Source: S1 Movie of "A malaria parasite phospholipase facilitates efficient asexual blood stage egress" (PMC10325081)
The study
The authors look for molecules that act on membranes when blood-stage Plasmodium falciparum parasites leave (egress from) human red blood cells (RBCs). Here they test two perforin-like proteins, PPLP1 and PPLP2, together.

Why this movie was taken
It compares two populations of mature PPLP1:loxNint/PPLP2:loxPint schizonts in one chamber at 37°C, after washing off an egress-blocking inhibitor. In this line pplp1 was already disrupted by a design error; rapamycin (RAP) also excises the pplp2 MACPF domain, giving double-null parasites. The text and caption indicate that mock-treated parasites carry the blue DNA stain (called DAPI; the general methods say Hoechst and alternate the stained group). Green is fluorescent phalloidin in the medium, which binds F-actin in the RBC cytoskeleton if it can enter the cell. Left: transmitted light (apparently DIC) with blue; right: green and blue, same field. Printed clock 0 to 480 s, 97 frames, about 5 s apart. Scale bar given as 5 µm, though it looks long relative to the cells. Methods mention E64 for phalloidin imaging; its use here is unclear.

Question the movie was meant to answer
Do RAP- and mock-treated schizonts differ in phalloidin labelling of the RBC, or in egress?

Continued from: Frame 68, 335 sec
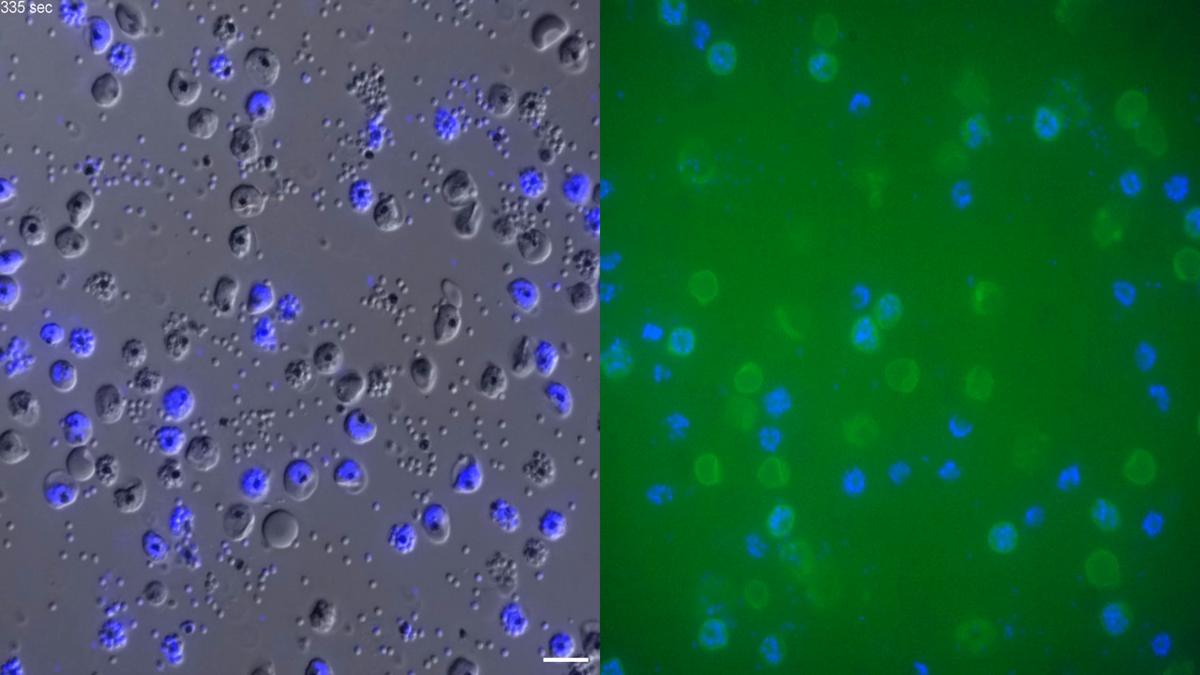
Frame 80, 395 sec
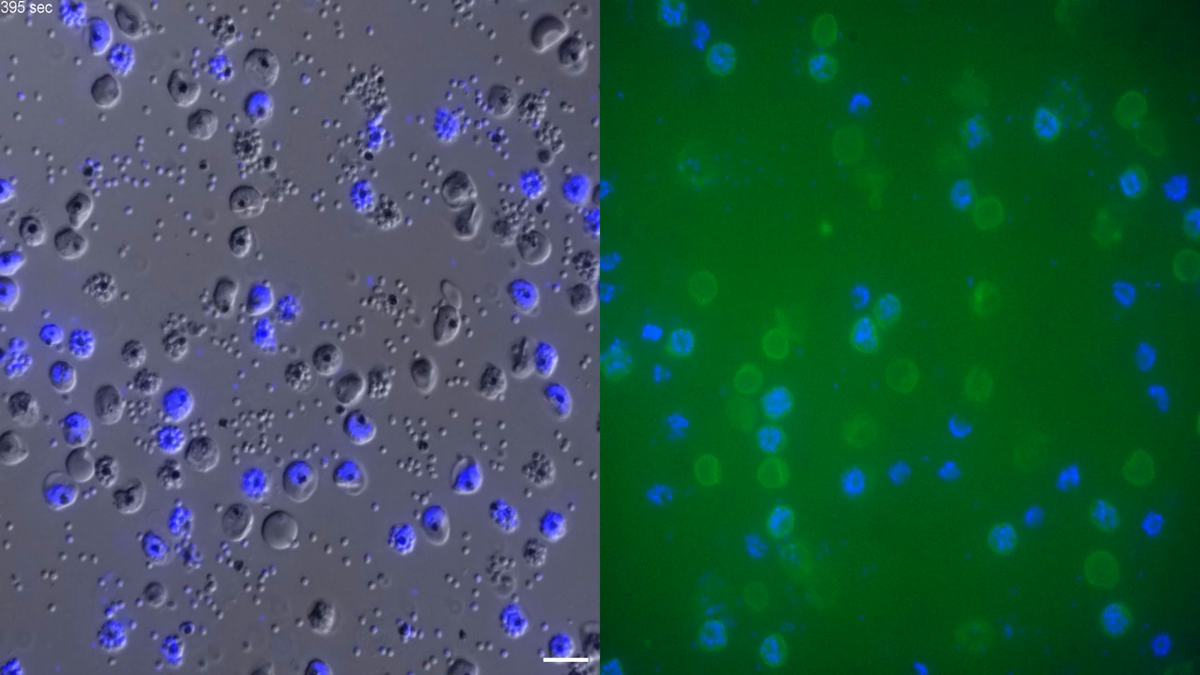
Membrane leakage keeps spreading through both groups, and cells label almost as soon as they loosen. The unstained, presumably RAP-treated, cell beside a folded remnant, which had just loosened at 335 seconds, has a faint phalloidin outline by about 340 and a clear one by 350. Two more unstained schizonts go from compact cells to ringed flowers: one in the upper centre loosens at about 340 and has a ring by 350, and one in the upper left half loosens at about 360 and has a ring by 370. The medium signal falls, so these rings are new binding to host actin.

Among stained, presumably mock-treated, schizonts, the cell near the bottom and the upper-right flower now have clear halos. New ones appear around two neighbouring schizonts in the left half from about 345, around one beside the upper-centre flower from about 365, and faintly around one in the lower centre by 395.

Most ringed flowers hold together, with no clear new burst. Permeabilisation is therefore outpacing final skeleton failure, and it still proceeds in cells thought to lack both PPLPs.

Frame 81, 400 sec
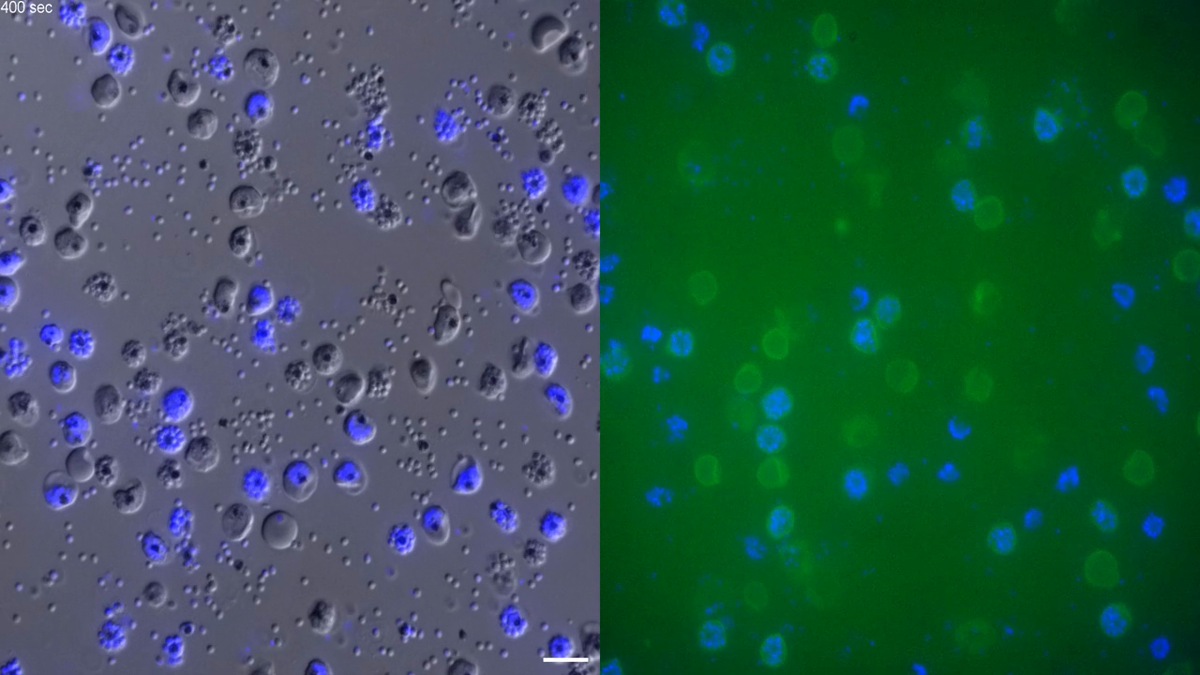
Neither population clearly enters a new egress step in these five seconds: no RBC visibly bursts, and no phalloidin ring appears that exceeds the small frame-to-frame variation. What is new is a refreshed DNA image. It shows that stained, presumably mock-treated, parasites in several flowers are still clustered as separate merozoites around haemozoin, so their loosening, previously judged from transmitted light, was real, and many of their leaky RBCs still hold them.

Nearby stained schizonts keep a compact or crescent-shaped DNA mass within unlabelled RBCs. They have therefore loosened neither their merozoites nor their host membrane about 400 seconds into the movie. Unstained schizonts show the same mixture of compact cells, intact ringed flowers and dispersed merozoites.

The spread within each group probably reflects schizont maturity and when each restarts PKG signalling. Leaky RBCs that stay whole fit slow skeleton cleavage; this interval adds no evidence for a PPLP2 effect.

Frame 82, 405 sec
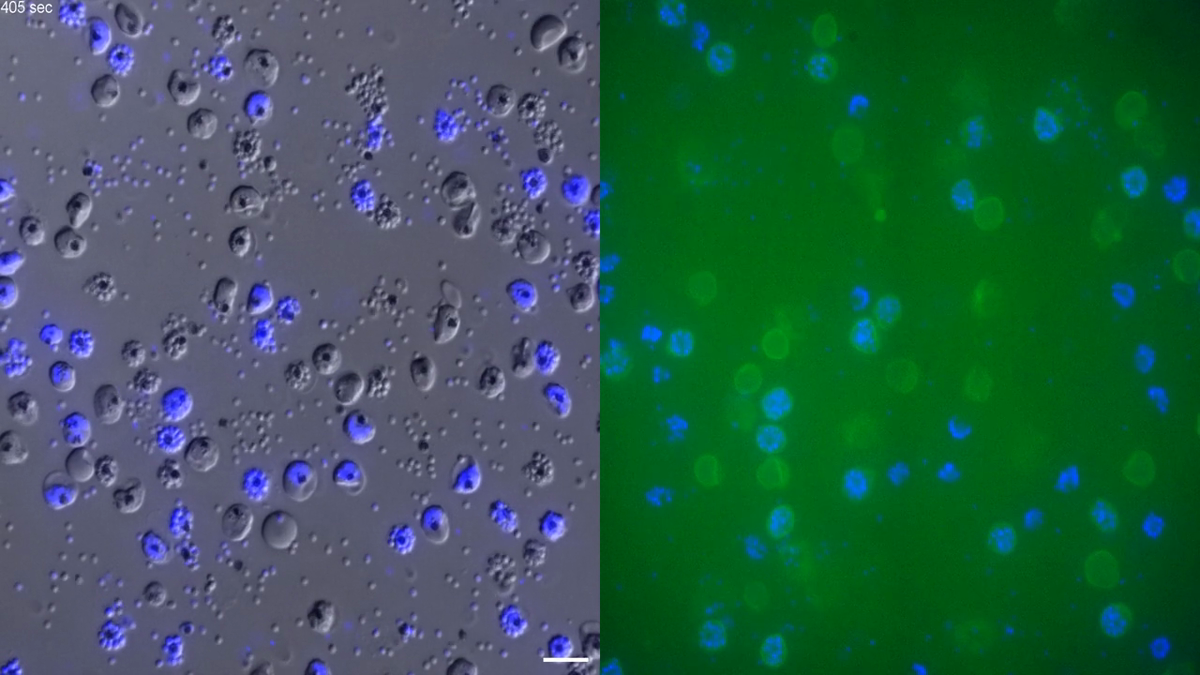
Neither population visibly takes a new egress step in these five seconds. No RBC bursts, and no new phalloidin ring rises above the slight brightening shared with the medium. The leaky RBCs in the central trio of stained, presumably mock-treated, parasites keep their halos and clustered merozoites, while the third member still has a compact DNA crescent and no halo. Ringed unstained flowers also stay whole. Host membranes can therefore be open to phalloidin while the skeleton still confines the parasites, in both groups.

The one clear movement is a small phalloidin-positive body, much smaller than an RBC, that shifts by about one RBC diameter through the medium. It carries no DNA signal, so it is probably a piece of actin-bearing RBC membrane or a vesicle shed after an earlier rupture; an unstained merozoite or dye aggregate is also possible. Its arrival beside other cells is not new leakage and says nothing about PPLP2.

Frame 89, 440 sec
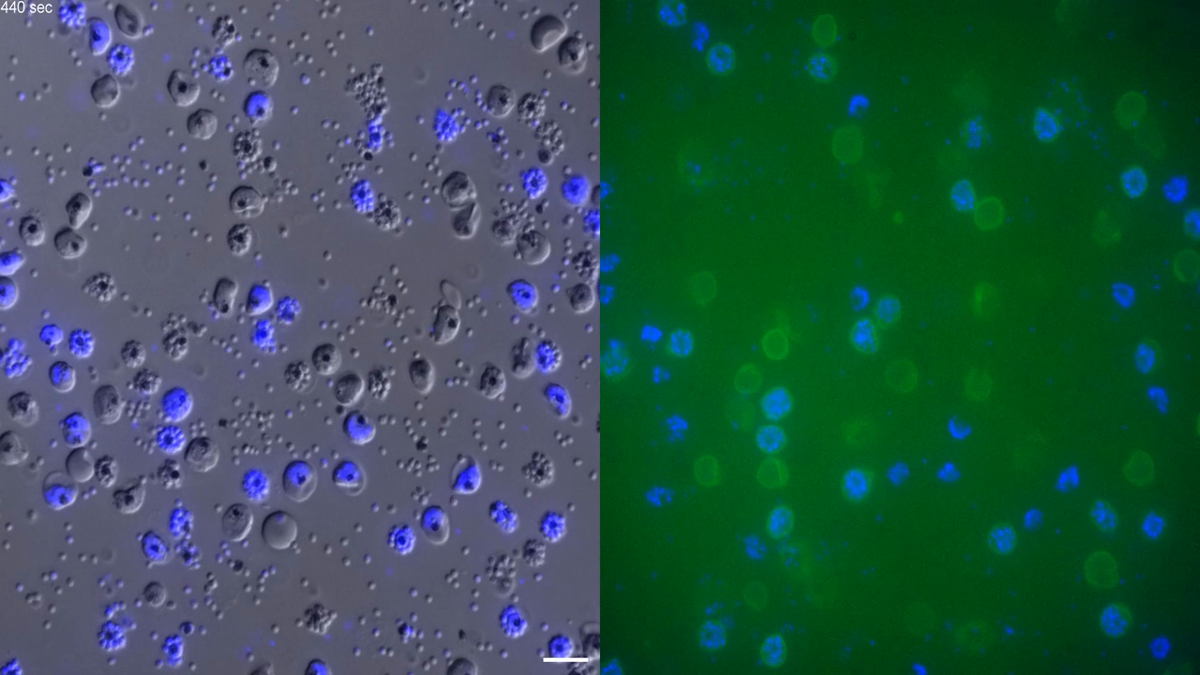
Leakage continues one cell at a time in both populations. Toward the right edge, a stained, presumably mock-treated, schizont loosens at about 410 seconds and gains a halo from about 415 to 420, and a second stained one below it loosens at about 420 and begins to label at about 425. Near the bottom of the field, an unstained, presumably RAP-treated, schizont that was compact at 405 becomes a flower of separate merozoites around haemozoin at about 430, and a faint phalloidin ring surrounds it by 435 to 440. Its vacuole has probably just broken down, and its RBC membrane opened within seconds, in a cell thought to lack both PPLPs.

No RBC clearly bursts in either group. The ringed unstained flowers and haloed stained clusters keep their merozoites for another 35 seconds, consistent with incomplete skeleton cleavage or with E64, if it was used. Compact stained and unstained schizonts also remain, so not every parasite has finished.

The small phalloidin-positive body settles beside other cells by about 415 and stays there without spreading label to them. The surrounding medium dims, so slightly fainter rings do not indicate actin loss.

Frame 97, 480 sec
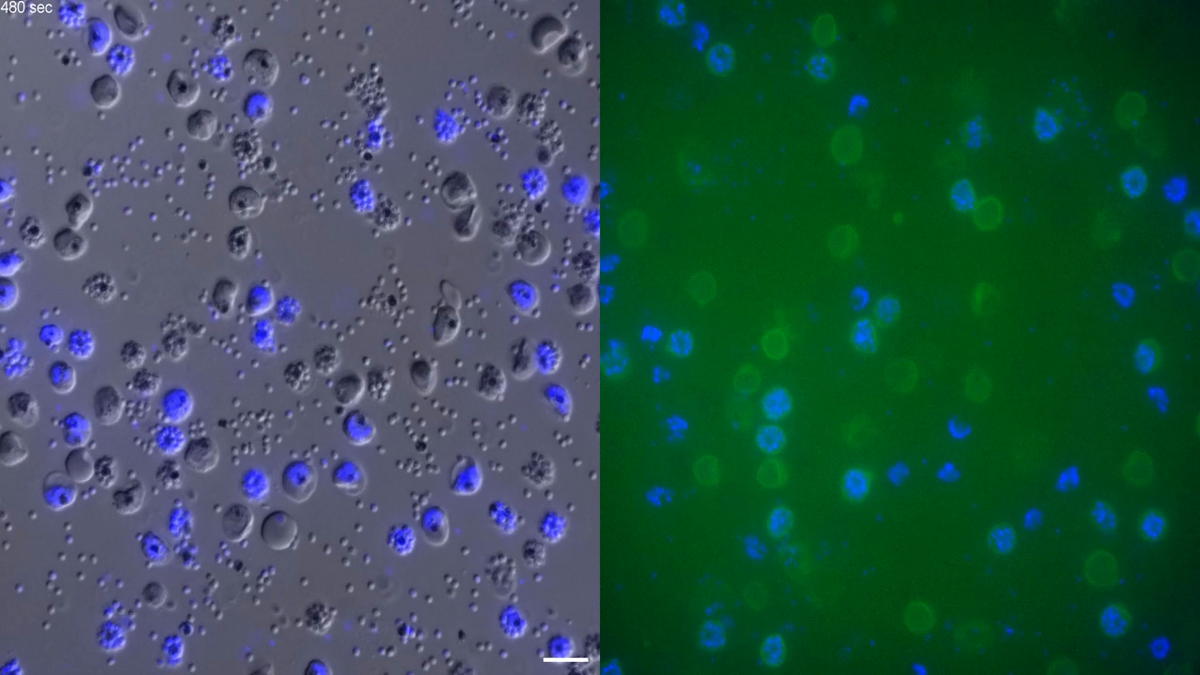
Membrane leakage continues, and all the new leaks are in unstained, presumably RAP-treated, schizonts. The flower near the bottom that had a faint ring at 440 seconds is brightly ringed by 480. A small unstained cell left of centre loosens at about 445 and gains a ring by about 455, one near the left edge loosens at about 450 and is a ringed flower by 480, and one at the bottom edge gains a ring by about 460. Another, left of centre, loosens at about 475 with only a trace of label at 480, probably just after vacuole breakdown.

The two stained flowers toward the right edge that began leaking before 440 now have strong halos, among the brightest in the field relative to the medium. No RBC clearly bursts, so skeleton failure remains the slow step.

The movie ends with closed, leaky and ruptured cells in both groups. If the staining key is right, neither permeabilisation nor rupture requires PPLP1 or the PPLP2 MACPF domain; another membrane-acting factor probably opens the host. Subtle rate differences, or a PPLP1 effect, cannot be judged without replicate counts or wild-type cells.

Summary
Daughter merozoites leave through two enclosures: the vacuole membrane, then the RBC membrane with its actin-spectrin skeleton. Other work places PKG and SUB1 upstream of vacuole breakdown and links SERA6 to skeleton cleavage (PMC8167364). At 0 s nearly all schizonts in both populations were closed, and phalloidin clearly outlined only one already permeable RBC. Leakage began at about 50 s in an unstained, presumably RAP-treated, schizont; a stained one ruptured at 80 to 90 s and an unstained one at about 100 s. By 200 s both groups had leaky hosts and scattered merozoites. In most cells phalloidin began to rise within about 5 s of the merozoites loosening, probably as the vacuole broke down, and then built into a ring over tens of seconds. Leakage continued to the end, but no clear rupture was seen after about 235 s. Many labelled RBCs still confined their merozoites at 300, 400 and 480 s, probably because their skeletons were incompletely cleaved. Each schizont started at its own time, and some in both groups stayed closed to the end.

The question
The movie answers this partly. Both populations let phalloidin reach RBC actin and both rupture, so there is no all-or-none difference. By 480 s about 28 of 49 stained and 30 of about 60 unstained infected cells had labelled, roughly half of each; at least 6 stained and 12 unstained ruptured. If the staining key is right, losing the PPLP2 MACPF domain when PPLP1 is already disrupted blocks neither step. Unstained cells led early (11 labelled against 4 stained by 150 s), but stained cells caught up by about 250 s. Small differences in rate or rupture need replicates with the dye swapped. With no wild-type cells, the movie cannot isolate a PPLP1 effect.

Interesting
1. Of about 15 hosts labelled by 150 s, 13 ruptured, mostly within a minute, whereas none of about 23 that began labelling after 250 s had ruptured by 480 s, in either group. The pattern is clear, its cause is not. E64 is known to hold leaky schizonts unruptured (PMC5500368), so gradual inhibition by any E64 present is one explanation; light damage or skeleton stabilised by bound phalloidin are others. Vary E64, illumination and phalloidin dose separately.

2. Merozoite loosening and the first phalloidin signal fell in the same or the next 5 s frame in nearly all of 46 cells scored, in both groups, matching the coincidence reported for another line (PMC5500368). Vacuole breakdown may release or expose the factor that opens the RBC, without PPLP1 or the PPLP2 MACPF domain. The closeness is well supported; which step comes first is not resolved. Image a vacuole-membrane marker with a small, fast entry probe at sub-second intervals.

3. A smooth, apparently uninfected RBC in the lower part of the field stayed unlabelled at 480 s despite released merozoites nearby, as did closed schizonts beside ruptured ones. The permeabilising activity may act only from inside the host, or dilute too fast. This is tentative. Apply concentrated egress supernatant to intact RBCs and to resealed ghosts loaded with it.

